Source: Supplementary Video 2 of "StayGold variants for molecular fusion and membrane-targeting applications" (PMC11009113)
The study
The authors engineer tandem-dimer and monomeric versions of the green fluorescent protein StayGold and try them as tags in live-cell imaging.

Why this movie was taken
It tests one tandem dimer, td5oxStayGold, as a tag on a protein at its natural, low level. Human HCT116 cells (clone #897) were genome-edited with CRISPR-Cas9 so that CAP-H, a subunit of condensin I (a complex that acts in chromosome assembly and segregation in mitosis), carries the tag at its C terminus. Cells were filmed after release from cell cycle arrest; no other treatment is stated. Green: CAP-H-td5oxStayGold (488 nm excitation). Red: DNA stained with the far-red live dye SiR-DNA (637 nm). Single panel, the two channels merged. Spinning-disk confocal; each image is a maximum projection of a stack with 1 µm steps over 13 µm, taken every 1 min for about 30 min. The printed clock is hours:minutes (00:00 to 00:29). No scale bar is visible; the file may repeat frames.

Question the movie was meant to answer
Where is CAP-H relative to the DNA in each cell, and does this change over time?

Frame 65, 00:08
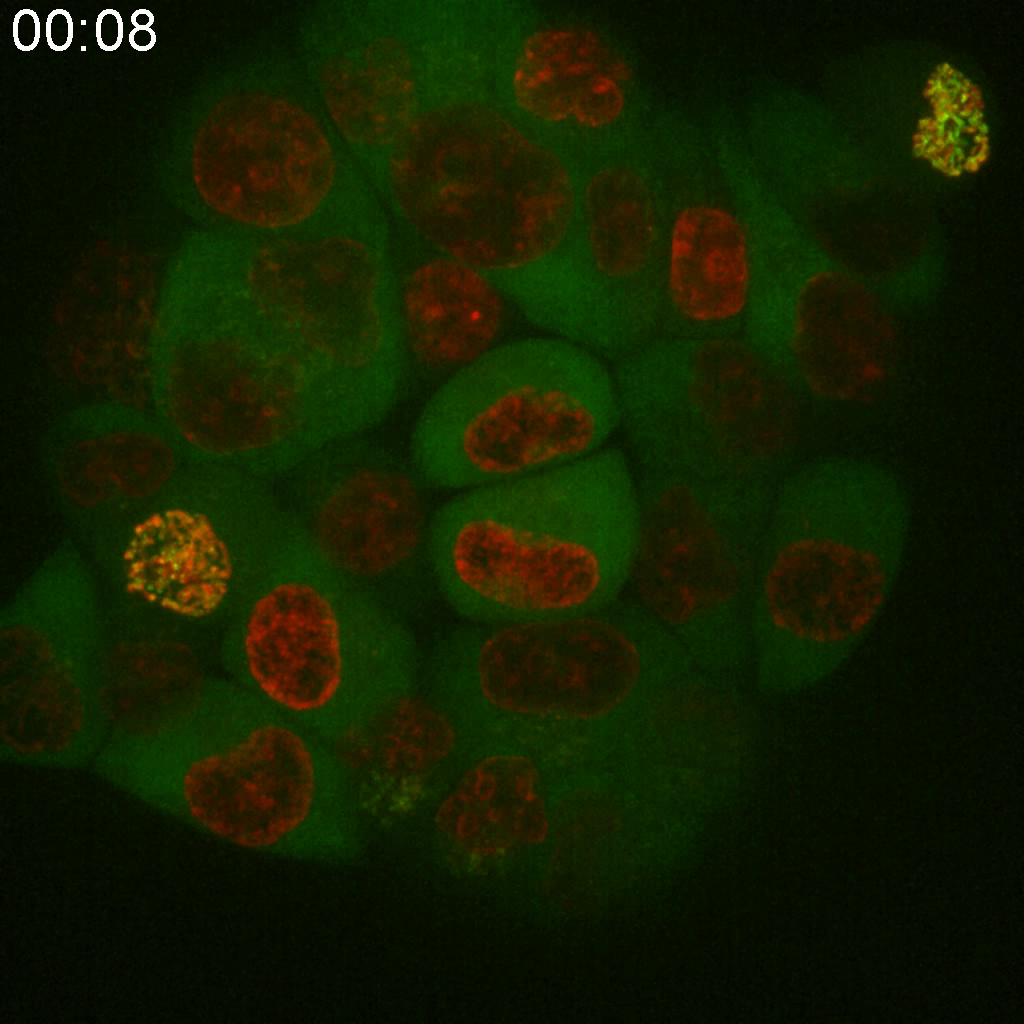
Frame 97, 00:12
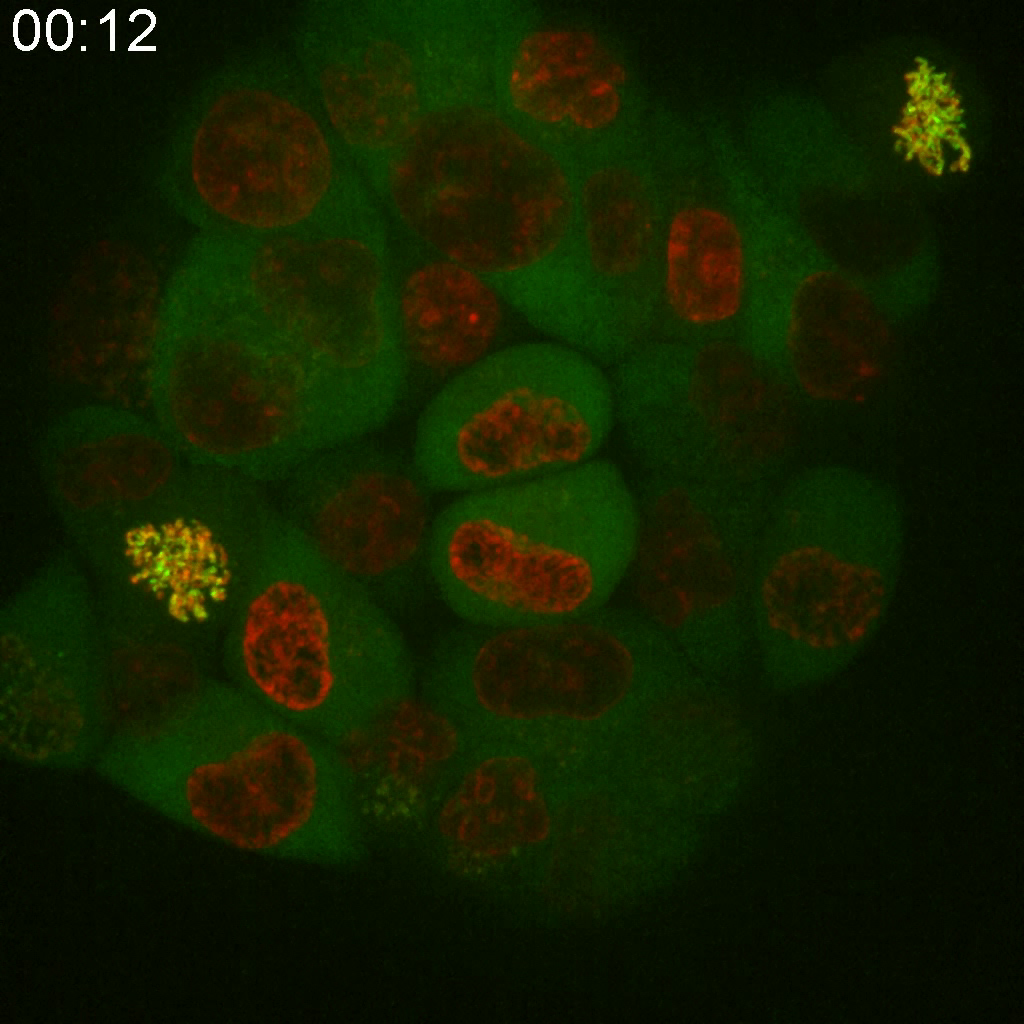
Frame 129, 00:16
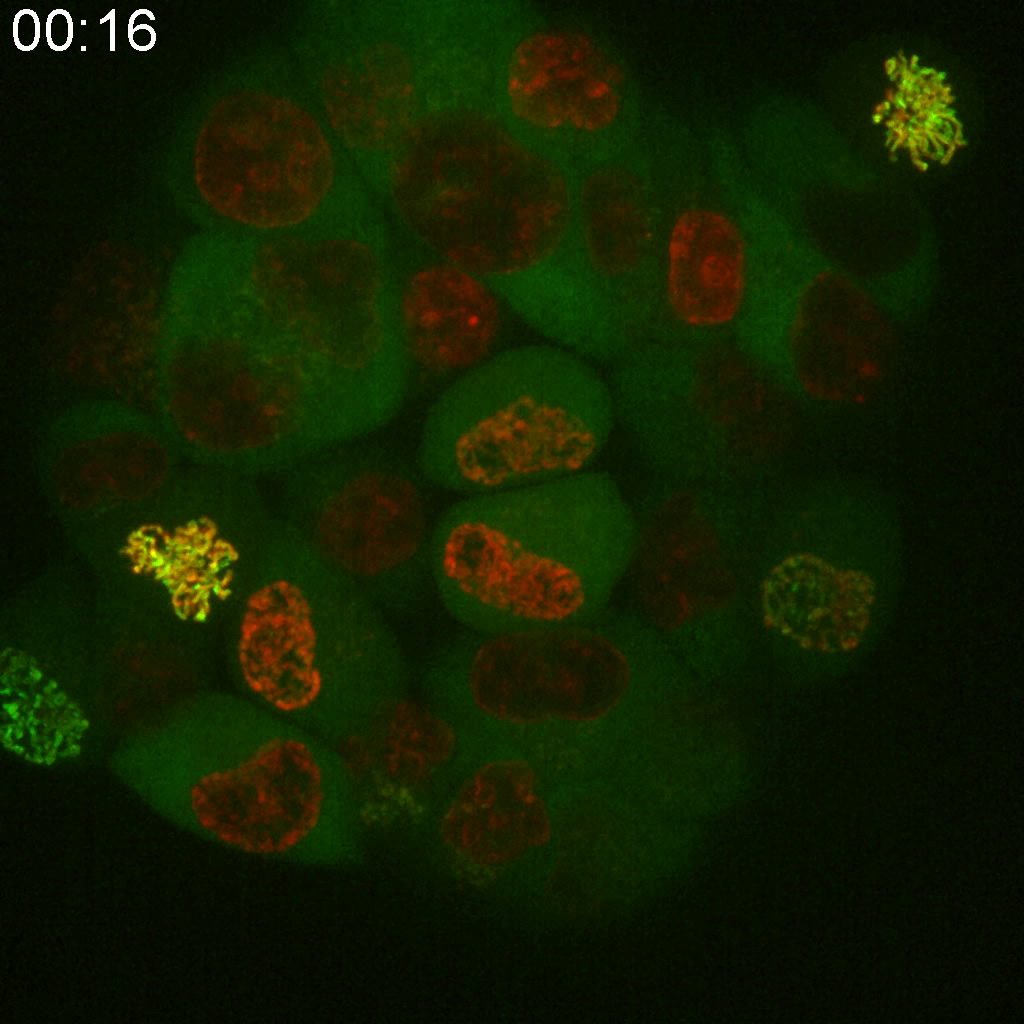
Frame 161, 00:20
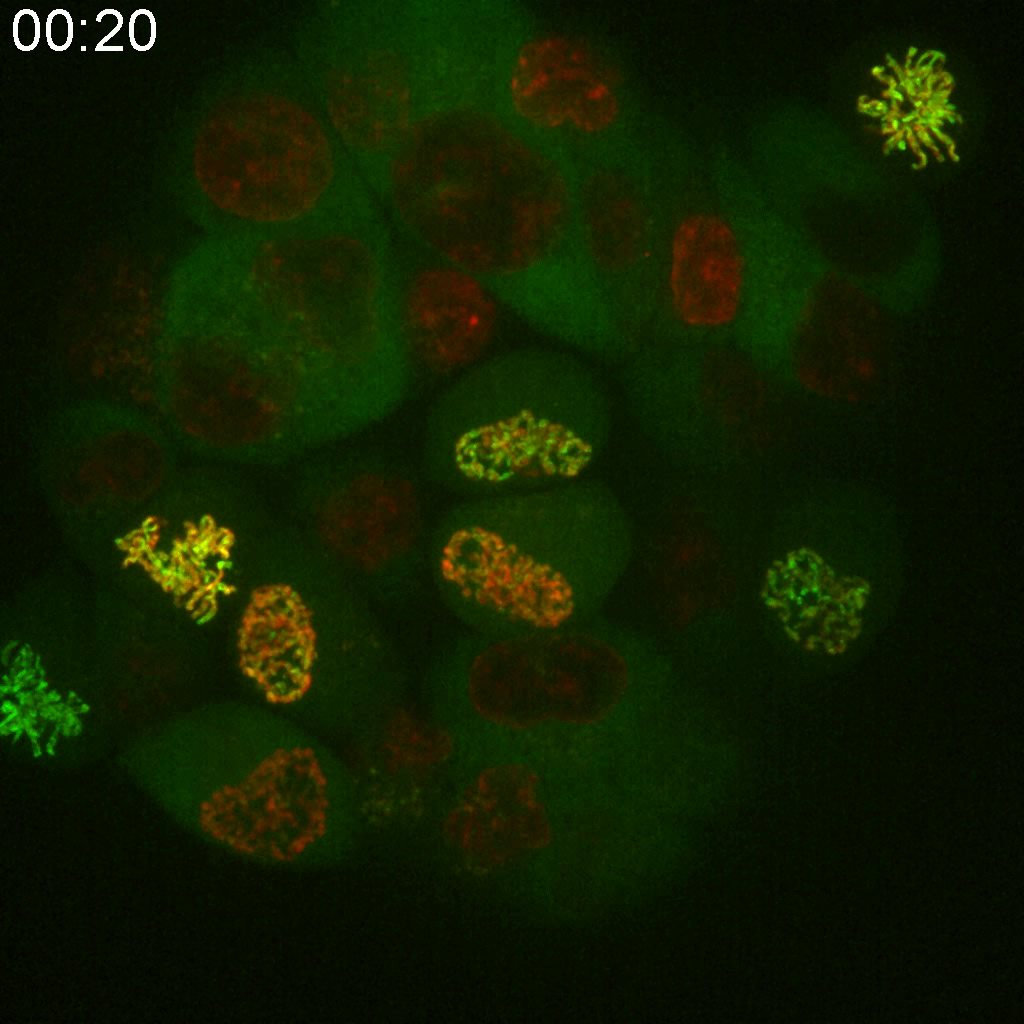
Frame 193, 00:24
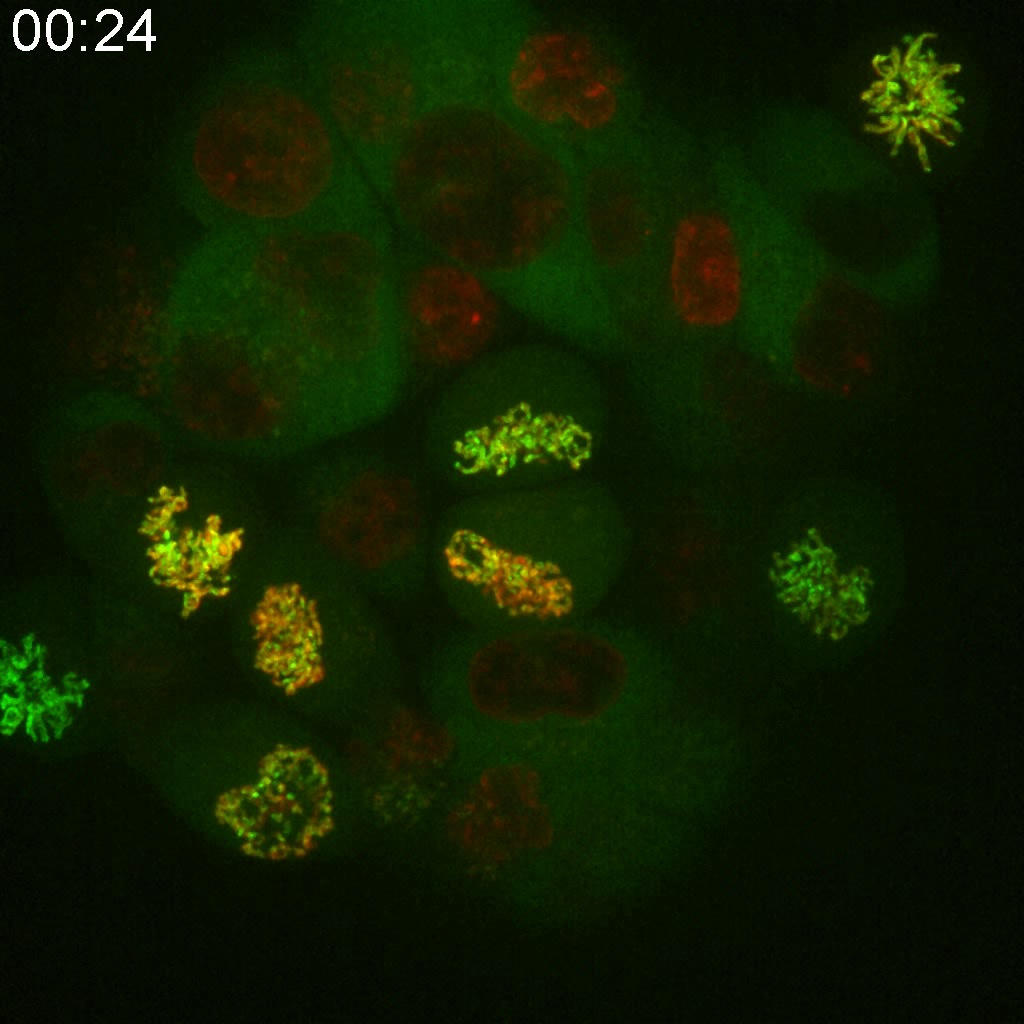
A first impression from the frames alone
CAP-H enters the nucleus about three minutes before it binds: access and loading are separate steps. Seen: in several cells the nucleus fills with diffuse CAP-H until it nearly matches the cytoplasm. Spots on the already clumped DNA appear only about three minutes later, with a similar lag in cells that enter at different times. Known: condensin I is a large complex, too big for passive passage through intact pores, and its mitotic activity depends on phosphorylation. Inference: either large pores open before full envelope rupture, or free CAP-H or a subcomplex enters first. Loading would then wait for a second switch, such as a CDK1 activity threshold, holocomplex assembly or a change in chromatin. If access alone were limiting, binding should track entry without a lag.

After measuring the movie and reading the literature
Condensin I seeps into nuclei, then gradually binds
In all eleven dividing human cells measured in two movies, the chromosome-shaping protein CAP-H seeped into the nucleus before it visibly bound the DNA; in the five filmed in a single plane, slow steady binding with under about a minute of extra delay in most of them accounts for the lag, whereas the other movie leaves a longer wait possible.

What cannot be tested first: there is no envelope marker, inert tracer, second subunit or kinase inhibitor, so the cause of the lag is inference. And one test went against my reading: all six main-movie cells prefer an extra delay of 90-285 s.

Before mitosis condensin I sits in the cytoplasm. The first reader saw its CAP-H subunit flood the nucleus minutes before decorating DNA, and proposed that loading waits for a second switch.

The sequence is real. In 6 of 6 main-movie cells, entering at different times, nuclear signal climbs while cytoplasm dims, and spots follow 2-4 min after entry is first detectable. Two non-dividing nuclei form no spots. At first spots the nucleus is at 0.42-0.81 of cytoplasm, not matching it; measured from half-filling, the lag is about zero.

A maximum projection could mislead, so the key test is the paper's Video 3, one plane at one frame per second. The nucleoplasm fills gradually, over 194-290 s, in 5 of 5 entering cells, so early filling is not cytoplasm above or below. But binding reaches 5% of final only 16-112 s after 10% entry, with the nucleus at 9-40% of cytoplasm.

The case for a switch assumed that access-limited binding shows no lag. If bound protein accumulates at a rate set by free protein, it must trail it. Without any delay this beats instant tracking in 5 of 5 single-plane and 6 of 6 main-movie cells. The default extra delay in Video 3 is 0-45 s; it excludes zero in 3 of 5. Assuming 200 s turnover raises it to 26-80 s up to filling, or 26-124 s overall; one cell gives 60-120 s over longer windows. None of five reaches three minutes. Binding rate per free molecule is roughly constant in 3 of 5 and rises in 2. Sampled once a minute, the same plane shows an apparent lag of 1-4 min in 4 of 5 cells.

So access and loading are separable; a common three-minute gate is not seen in the single-plane cells, but the main movie leaves it open. I expected projection to explain the difference; a pseudo-projection did not confirm it.

The source paper already calls binding concerted and limited by reaction rather than diffusion, but neither describes nor plots the nuclear free pool. The nearest paper opened, Samejima 2022, reports barrier loss before lamina breakdown and condensin I accumulation on chromatin; Walther 2018 assumes equilibrium in prophase. What is left as new is the timing of free and bound CAP-H in eleven cells: useful kinetics of known biology, not a new step.

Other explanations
1. A minutes-long second switch (CDK1 threshold, KIF4A, CAP-H tail phosphorylation, holocomplex assembly). For: 6 of 6 main-movie cells prefer a delay, 4 of 6 by at least 165 s; loading is cell-cycle regulated even without a nuclear envelope in frog extracts. Against: 0 of 5 single-plane cells give a delay near 3 min in any fit, the largest being 124 s; binding begins there at 9-40% of cytoplasmic level. 12%.
2. A short (under 2 min), cell-dependent gate, or a rising binding rate. For: 3 of 5 non-zero delays and c1, c4 rising rates. Against: c5 needs none; c3 needs about 15 s. 22%. Untested causally.
3. Projection artefact. Against as the whole story: filling is real in single plane; pseudo-projection added no clear delay, though it did not model cytoplasm above and below. For: the floor before entry is about 28 of 64 display units and lags are longer there. Whole explanation 3%; contributor to the longer main-movie lag perhaps 35% (inference).
4. Instant equilibrium binding. Worst early fit in 5 of 5 single-plane and worse than accumulation in 6 of 6 main-movie cells. 2%.
5. Free tag or a subcomplex enters first. Untestable without a second subunit. Western blot described in the supplement lists the expected tagged size. About 5%, not exclusive of 1-2.
6. Red-to-green leak or chroma compression as false early spots. Present before entry (small positive green-on-red slope, some heavily compressed frames), but roughly constant; reduced by 2x2 averaging and baseline subtraction. It could shift onsets by tens of seconds (inference), so delays of 15-45 s should not be over-read.

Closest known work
PMC8823707, Samejima 2022 (opened by passages; nearest): chicken DT40 cells lose the nuclear barrier in prophase while lamin B1 is still at the rim, cytoplasmic proteins gain access before NEBD, and condensin I accumulates on chromatin; cites Dultz 2008 and Lenart 2003. Same: access before full breakdown. Differs: 3xGFP-NLS and chromatin proteomics, not live free versus bound CAP-H. Left as new: per-cell timing and kinetics of free and bound CAP-H in human cells (11 cells).
PMC11009113 (source, opened): same data, states concerted, reaction-limited, single-step binding; does not measure the free nuclear pool or its lead.
PMC6028534, Walther 2018 (opened by passages): tagged CAP-H with SiR-DNA every 90 s; separates soluble from bound but assumes binding equilibrium before NEBD and free chromatin level equal to cytoplasm after it. Differs: here instant tracking fits poorly during entry.
PMC9797191, CAP-H N-tail (opened by passages): regulated loading in envelope-free extracts; a candidate switch, not cell timing.
PMC11790958 (KIF4A activates condensin I): abstract only. Gerlich 2006 and Dultz 2008 not found by search and not read.

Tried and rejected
First segmentations used seeds shifted by the sheet header and mixed cells; replaced by checked masks. The first Video 2 fits swapped two arrays and are void; a check is the corrected version. A check crashed on a negative power and was rerun. Accumulation with a fixed 200 s unbinding time and no delay fits worse than plain accumulation up to filling in 5 of 5 cells; with a delay it gives 26-80 s and is the better model in c4. Whole-nucleus totals give delays of 0-90 s. Pseudo-projection of Video 3 was meant to show that projection causes the longer main-movie delay; it did not, and its fit for c5 was uninformative (0-295 s).

